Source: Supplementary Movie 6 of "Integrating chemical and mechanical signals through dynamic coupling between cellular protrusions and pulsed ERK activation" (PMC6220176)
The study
The authors film fluorescent sensors in cultured human and mouse cancer cell lines to ask how Ras, PI3K, actin and cell-shape activity relate to ERK signalling in single cells.

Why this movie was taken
It compares sensor activity at the basal surface of an SKOV3 (human ovarian cancer) cell before (top row, -LatA) and after (bottom row, +LatA) 5 µM latrunculin A, an inhibitor of actin polymerization. Columns: LifeAct (F-actin), PH (PH domain of AKT, binds PIP3 made by PI3K), Lyn (membrane marker). Imaging is TIRF, which shows only the cell surface close to the coverslip. These are not raw images: each is a frame-difference image, showing the percentage change in intensity at each pixel between frames a set interval apart, in false colour (no colour bar; hotter colours presumably mean larger increases). A dark area is therefore not necessarily free of sensor. Each row has its own clock (h:min:s), 0 to 1:45:00, about 90 s per frame; when the drug was added relative to the lower clock is not stated. Scale bar 15 µm.

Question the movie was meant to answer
Where and when do the three signals change at the basal surface, and does this differ after latrunculin A?

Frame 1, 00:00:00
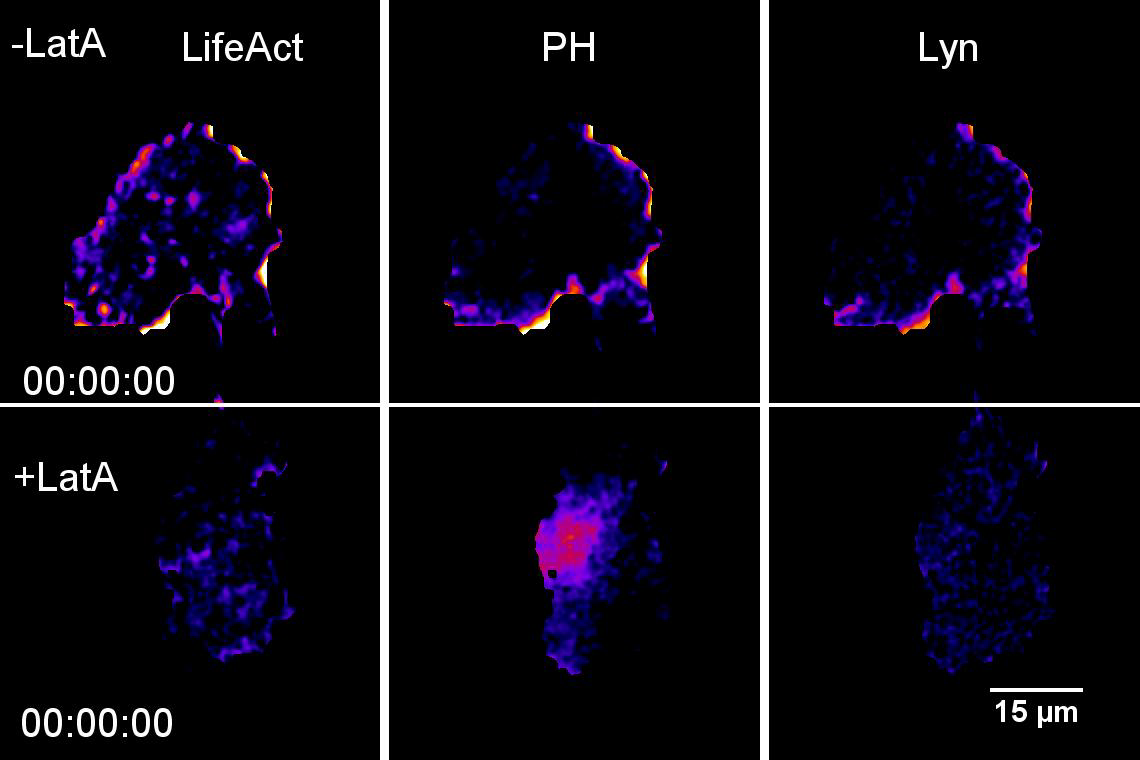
The SKOV3 cell's basal membrane couples signalling to movement. PI3K makes PIP3, which recruits the AKT PH domain from the cytosol. In many migrating cells PIP3 helps activate Rac and Arp2/3-driven actin assembly, which pushes the edge outward, while actin can feed back on PI3K. Latrunculin A sequesters actin monomers, so it tests whether PIP3 activity needs new filaments. Lyn is the control: newly attached membrane raises all three signals, whereas true PH recruitment should exceed Lyn. Each image compares averages of the base about 6 min apart, so events closer together than that cannot be ordered securely.

Before drug, the cell is probably extending its margin along one flank and parts of the base, where LifeAct, PH and Lyn all rise in a narrow rim. Because Lyn rises too, much of that PH gain may be fresh membrane contact, although PH looks stronger than Lyn in places. LifeAct also rises in small spots across the interior and along the opposite flank with little PH or Lyn, suggesting local actin remodelling, perhaps at adhesions, without matching PIP3 production.

In the latrunculin row, the cell shows no comparable advancing rim, and LifeAct gains are weak and scattered. Yet PH is rising over a broad patch, about 18 by 13 µm and reaching one edge, while Lyn stays low. PIP3 is therefore probably accumulating there without protrusion or a matching actin rise.

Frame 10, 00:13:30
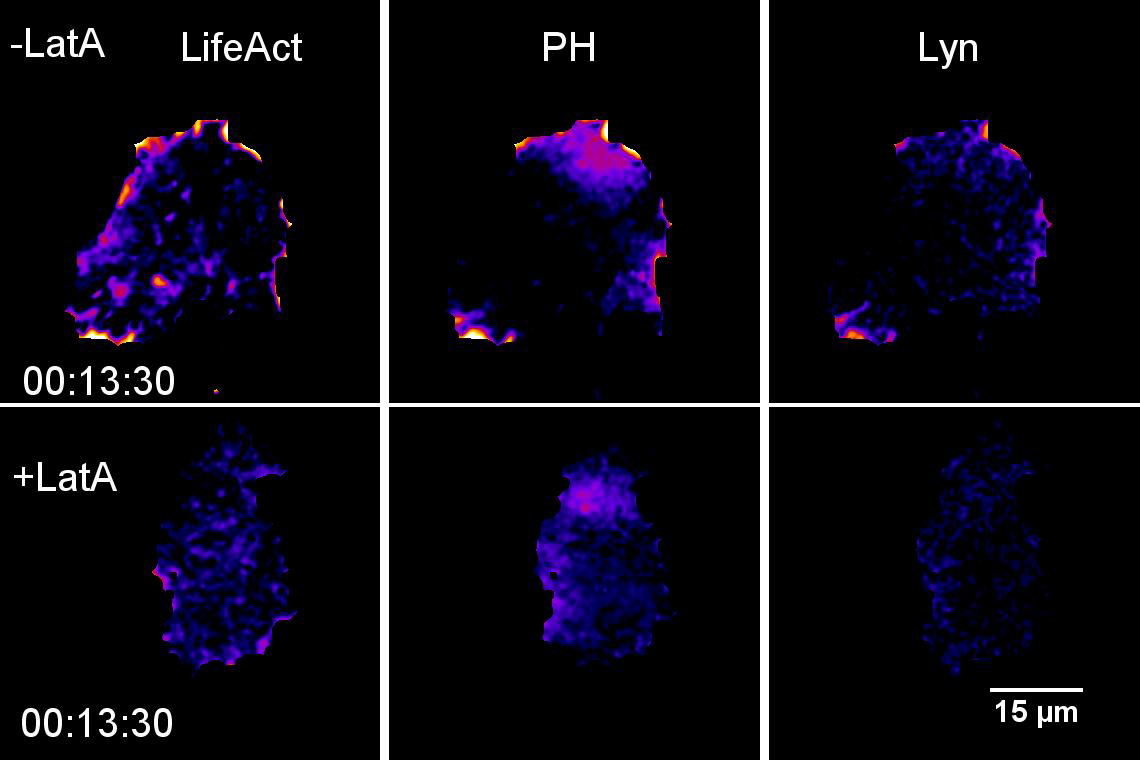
The latrunculin-treated cell is probably propagating a wave of PI3K activity that does not need new filaments. The zone of PH gain intensifies on one flank until about 4.5 min, spreads across the base to the opposite side by 9 min, then appears in the narrow upper lobe as the first zone fades. LifeAct stays weak, so no actin wave explains it. Lyn gains only faintly, though most where PH gains most, so closer contact could add a little, or PH fluorescence may spill into that channel. In Dictyostelium, similar PIP3 waves travel in latrunculin, sustained by self-amplifying Ras signalling with delayed inhibition (PMC6432713).

Before drug, PIP3 is also mobile: a broad PH zone appears along the left flank, then shifts across the top, clearly exceeding Lyn, so this part is genuine recruitment. The upper margin gains all three signals after PH rises beneath it, consistent with PIP3 promoting protrusion. LifeAct instead rises transiently in a central streak at 3–6 min where PH does not, so actin remodelling and PIP3 gain are not locked together.

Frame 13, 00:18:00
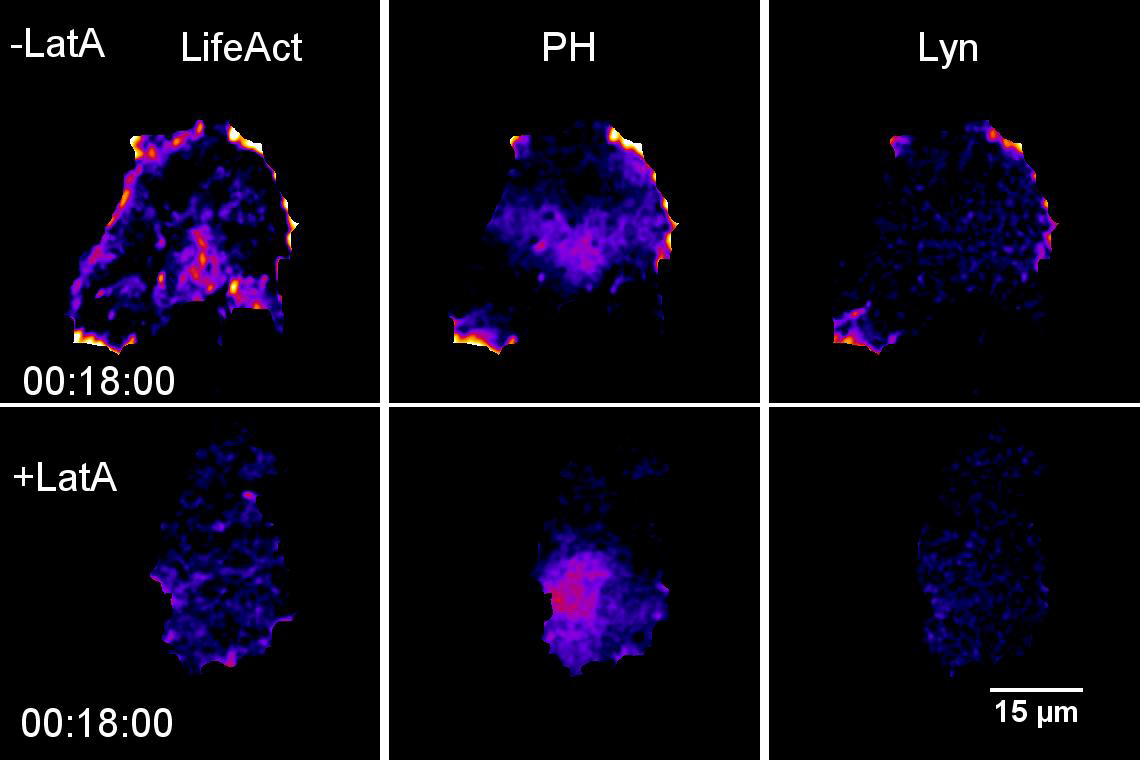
The latrunculin-treated cell appears to start a second round of PI3K activity. PH gain dies out in the narrow lobe while it builds along one flank of the main body from 15 min, then widens across the lower base by 18 min. The wave had crossed this region by 9 min, so the membrane has probably recovered from delayed inhibition and become excitable again. LifeAct stays weak, so no filament wave explains it, and Lyn rises only faintly along the same flank, far less than PH.

Before drug, PH gain fades beneath the upper margin and a new band forms from the right flank, spanning the mid-cell by 18 min with little Lyn. This time LifeAct rises with it in the centre but also extends beyond it toward the lower edge, consistent with PIP3–actin coupling that is local and incomplete. The left margin gains LifeAct without PH, perhaps from bundles or adhesions. The upper-right edge and lower-left corner gain all three, as expected for spreading membrane.

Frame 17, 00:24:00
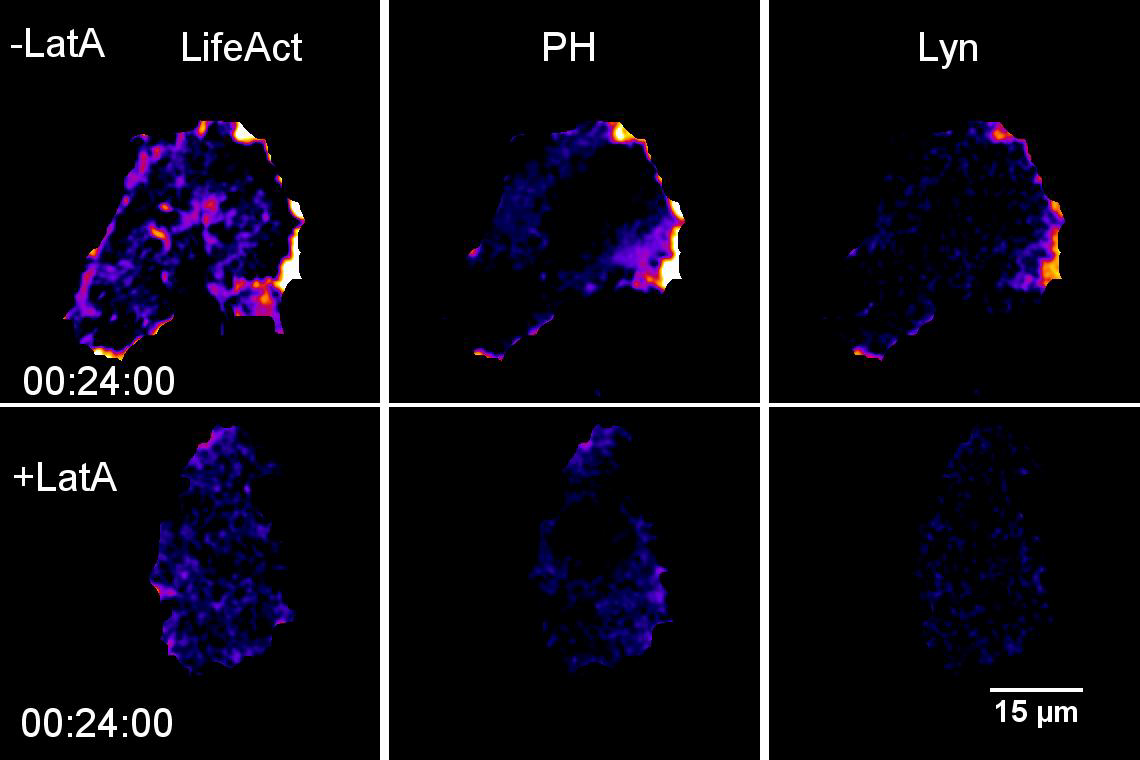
The latrunculin-treated cell's second round of PI3K activity spreads and then weakens. PH gain moves from the flank across the lower base by 19.5–21 min, then falls to a faint remnant on the far side by 24 min. This means PIP3 has stopped rising there, though not necessarily that it is gone. The narrow lobe starts gaining PH again from 21 min, repeating the earlier order, but the region between shows little gain, so the lobe may be firing separately. LifeAct rises slightly at that tip; Lyn stays low.

Before drug, the mid-cell PH band drifts toward the left flank and fades, while a new zone builds at the lower right margin from 21 min. That margin bulges outward as LifeAct, PH and Lyn all climb, so it is probably protruding and laying down fresh membrane. PH gain behind the edge exceeds Lyn, suggesting real PIP3 production as well. The lower-left corner's spreading slows to a thin rim.

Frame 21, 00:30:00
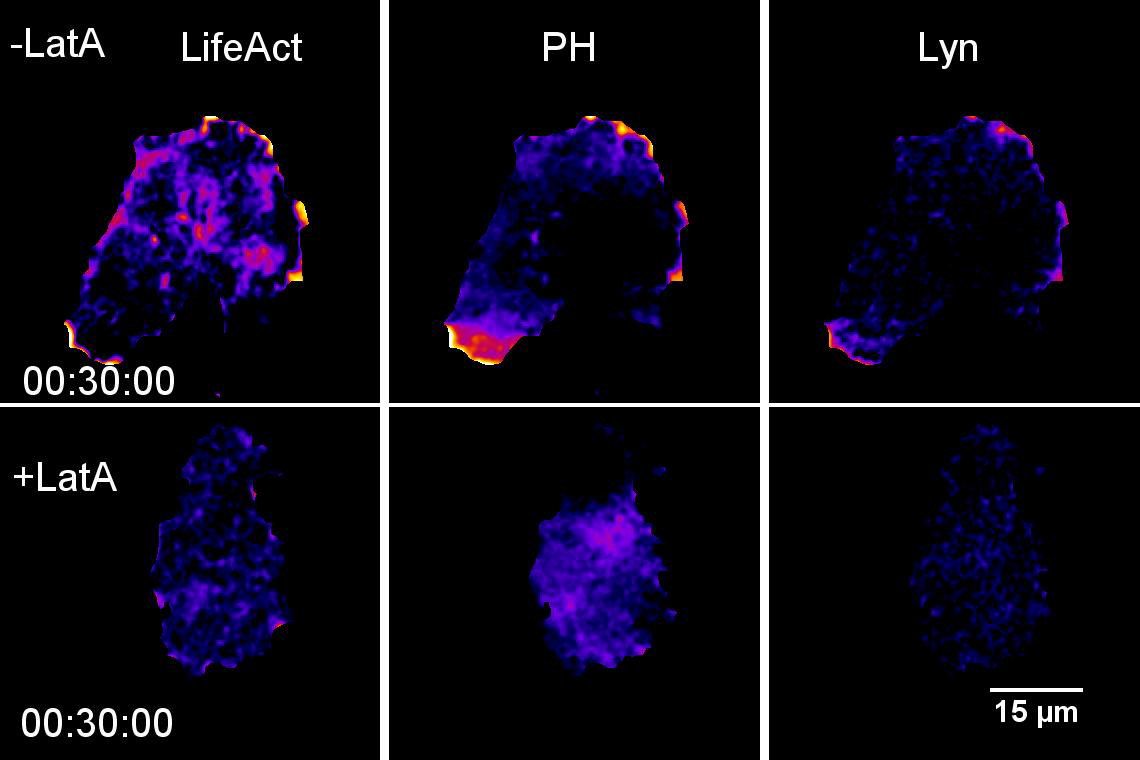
The latrunculin-treated cell enters a third round of PI3K activity, this time almost synchronously. Faint PH gain crosses the formerly quiet upper body at 25.5 min, fills most of the main body by 27 min and strengthens to 30 min, as the narrow lobe's gain dies out. The lobe may therefore have passed activity downward after all, though 90 s sampling cannot exclude independent firing. Rounds come roughly 12 min apart, as expected if membrane recovery sets the rhythm. LifeAct stays weak and Lyn low, so this rise again needs little new filament assembly or contact.

Before drug, PI3K activity shifts to the lower-left corner. PH gain builds there from 25.5 min and fills the tip by 28.5 min, while LifeAct shows little matching rise. By 30 min LifeAct brightens along the rim and Lyn rises modestly, as in slight spreading. PIP3 may lead it, but a lead of one or two frames is shorter than the span each image compares, so the order is uncertain. The lower-right protrusion slows as its PH gain fades, while LifeAct still rises mid-cell without PH.

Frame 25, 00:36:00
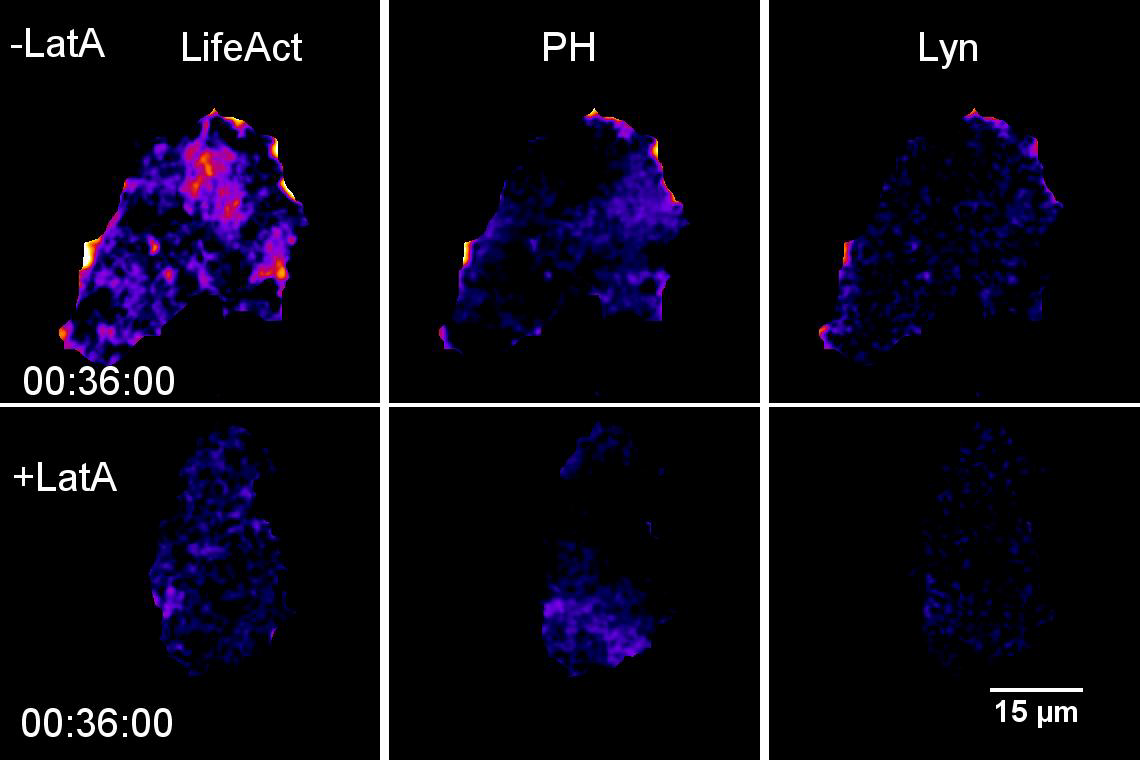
In the latrunculin-treated cell, the third round of PI3K activity peaks and then switches off in order. PH gain is strongest across the main body at about 31.5 min, then recedes from the upper body downward until only the lower base is still rising by 36 min. The narrow lobe begins a faint new gain along its rim from 34.5 min, about 13 min after its last start, so the rhythm probably persists. LifeAct adds only a small patch on one flank; Lyn stays low.

Before drug, the lower-left PH surge ends: gain shifts up the left flank by 33 min and is nearly gone by 36 min. That flank then bulges with all three signals, as in local protrusion. PH gain also builds at the upper right with little Lyn. LifeAct now rises in the lower-left and upper-central regions after their PH gain fades, so actin assembly may lag PIP3 by minutes, although recovery from earlier filament loss could look the same.

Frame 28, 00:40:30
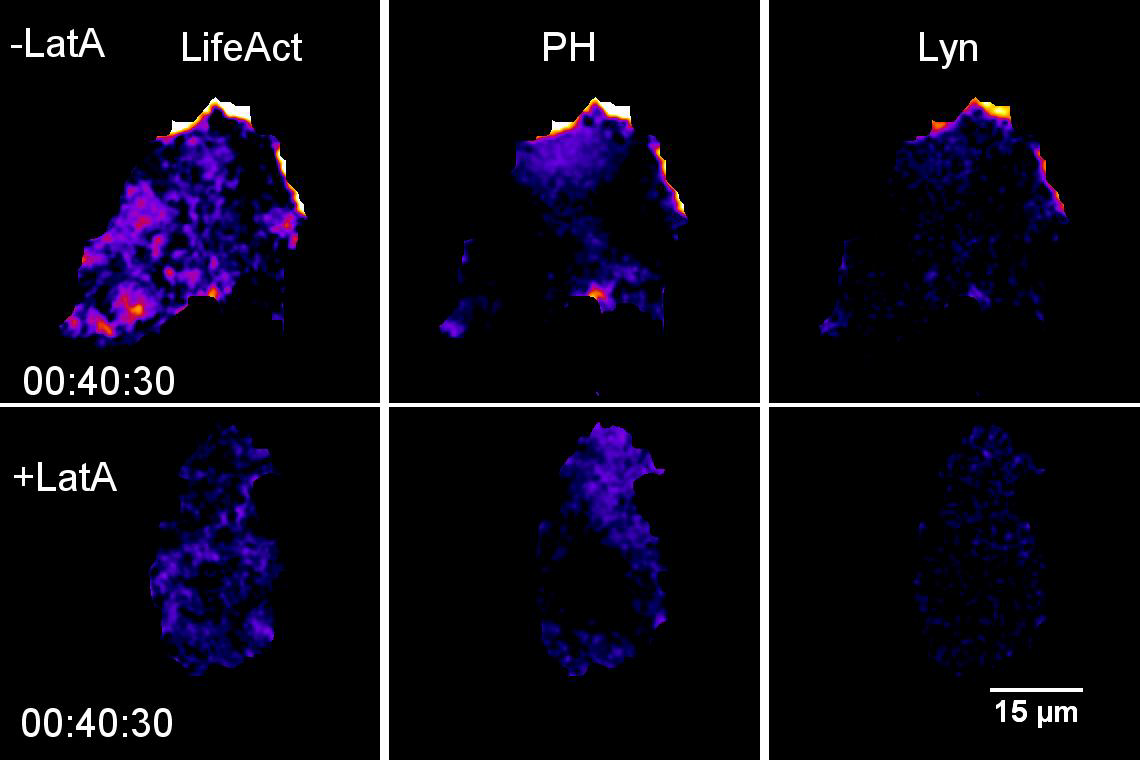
The latrunculin-treated cell keeps its rhythm. The narrow lobe's faint rim of PH gain fills the lobe by 39 min and strengthens by 40.5 min, as the gain in the lower base fades. This time PH gain forms a continuous band from the lobe down one flank into the main body, strengthening the case that the lobe passes PI3K activity downward. The main body's centre shows no gain, so it may still be refractory. LifeAct rises weakly across parts of the main body where the last PH surge has passed, perhaps residual actin responding late; Lyn stays low.

Before drug, PH gain fades at the upper right and reappears at the upper left from 39 min, clearly exceeding Lyn by 40.5 min. The top margin protrudes with all three signals, but it was already advancing by 37.5–39 min, so PIP3 does not clearly lead here and may instead reinforce protrusion. LifeAct gain shifts to the left flank and lower-left corner, mostly without PH. The left bulge stalls, and a small PH focus appears at the concave lower edge.

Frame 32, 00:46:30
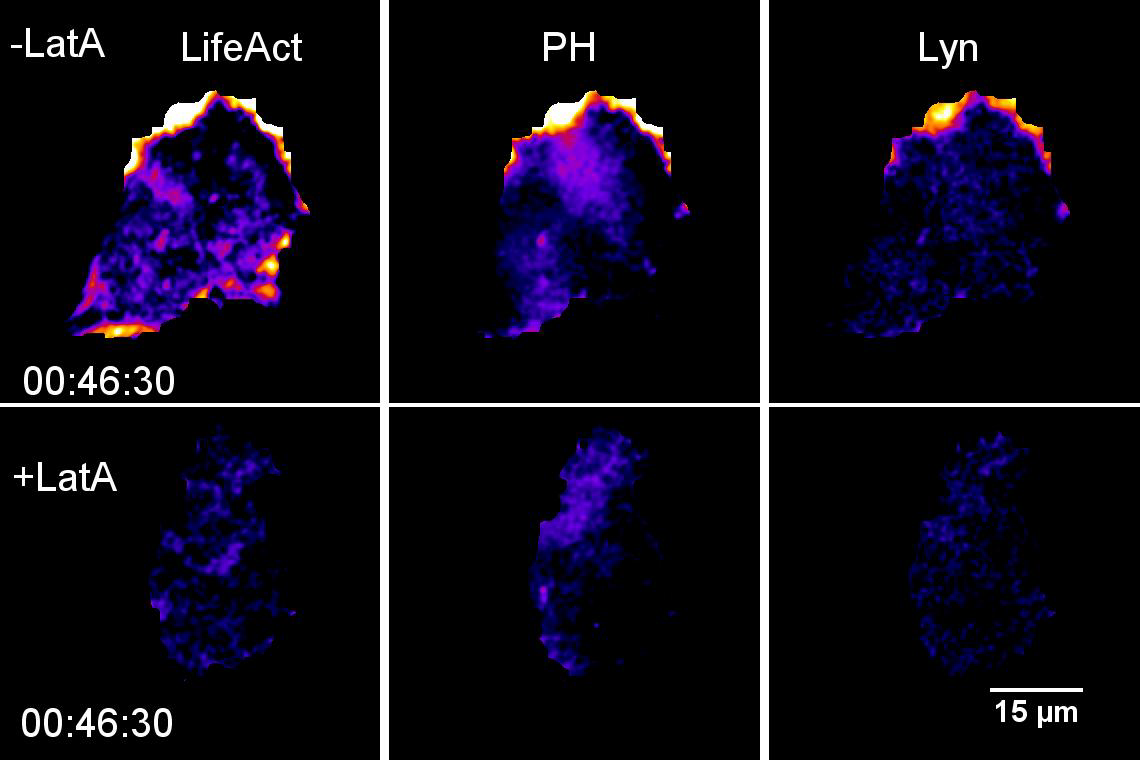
Before drug, the cell polarises its protrusion toward the upper margin, with PI3K activity surging behind it. PH gain at the upper left climbs to a peak at about 43.5–45 min, far above Lyn, then shifts inward and weakens by 46.5 min. The advancing rim, with all three signals, meanwhile widens down both shoulders and bulges at the upper left, so PIP3 may be helping to broaden protrusion that had already begun. LifeAct shows almost no gain beneath the PH peak. It rises instead along the lower-left and lower-right edges with little PH or Lyn, while those margins draw in, probably actin bundling or contraction at a retracting rear. The lower-edge PH focus fades by 45 min, and a fresh zone then spreads into the lower-left body.

In the latrunculin-treated cell, the right-flank PH band dies out by 43.5 min without filling the main body. Gain instead moves from the lobe into the upper-left flank, with a thin strip below. PI3K activity therefore still travels without a matching LifeAct rise, but the main body has not repeated its full surge, so the 12-minute rhythm does not hold cell-wide.

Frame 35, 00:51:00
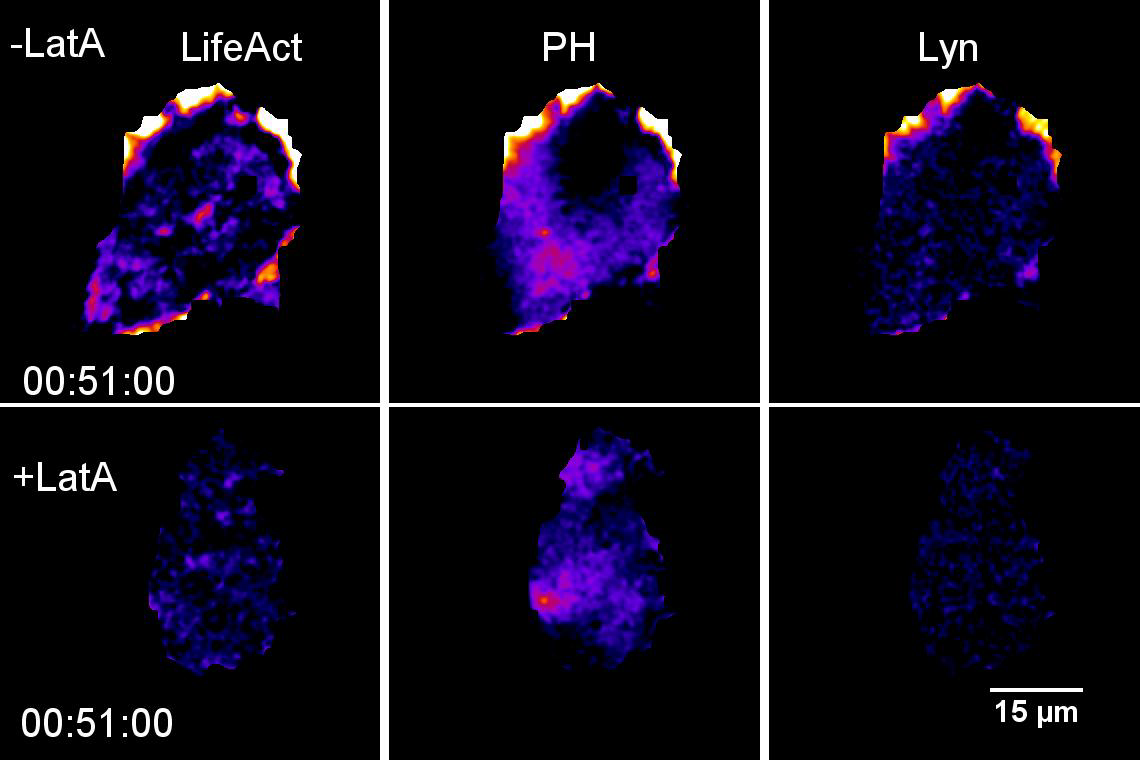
In the latrunculin-treated cell, PI3K activity spreads across the main body again, strongest at one point. A small PH focus on the left flank strengthens by 48 min, just as the band descending from the lobe reaches that flank, and gain then spreads rightward across most of the main body by 51 min. Lobe, flank and focus are joined by continuous gain at 48–49.5 min, so transmission from the lobe seems at least as likely as local firing at the focus. The main body's last full surge began about 22 min earlier, so it probably missed or only partly joined a round. LifeAct stays weak and Lyn low.

Before drug, PH gain leaves the upper interior, merges with the lower-left zone and forms a crescent around a quiet region, as expected of an excitable wave leaving refractory membrane behind. Lyn rises far less. LifeAct rises modestly in part of that quiet region, again consistent with actin rising after PIP3. The leading rim splits at its apex into two protruding shoulders, while the lower-left tail continues to retract.

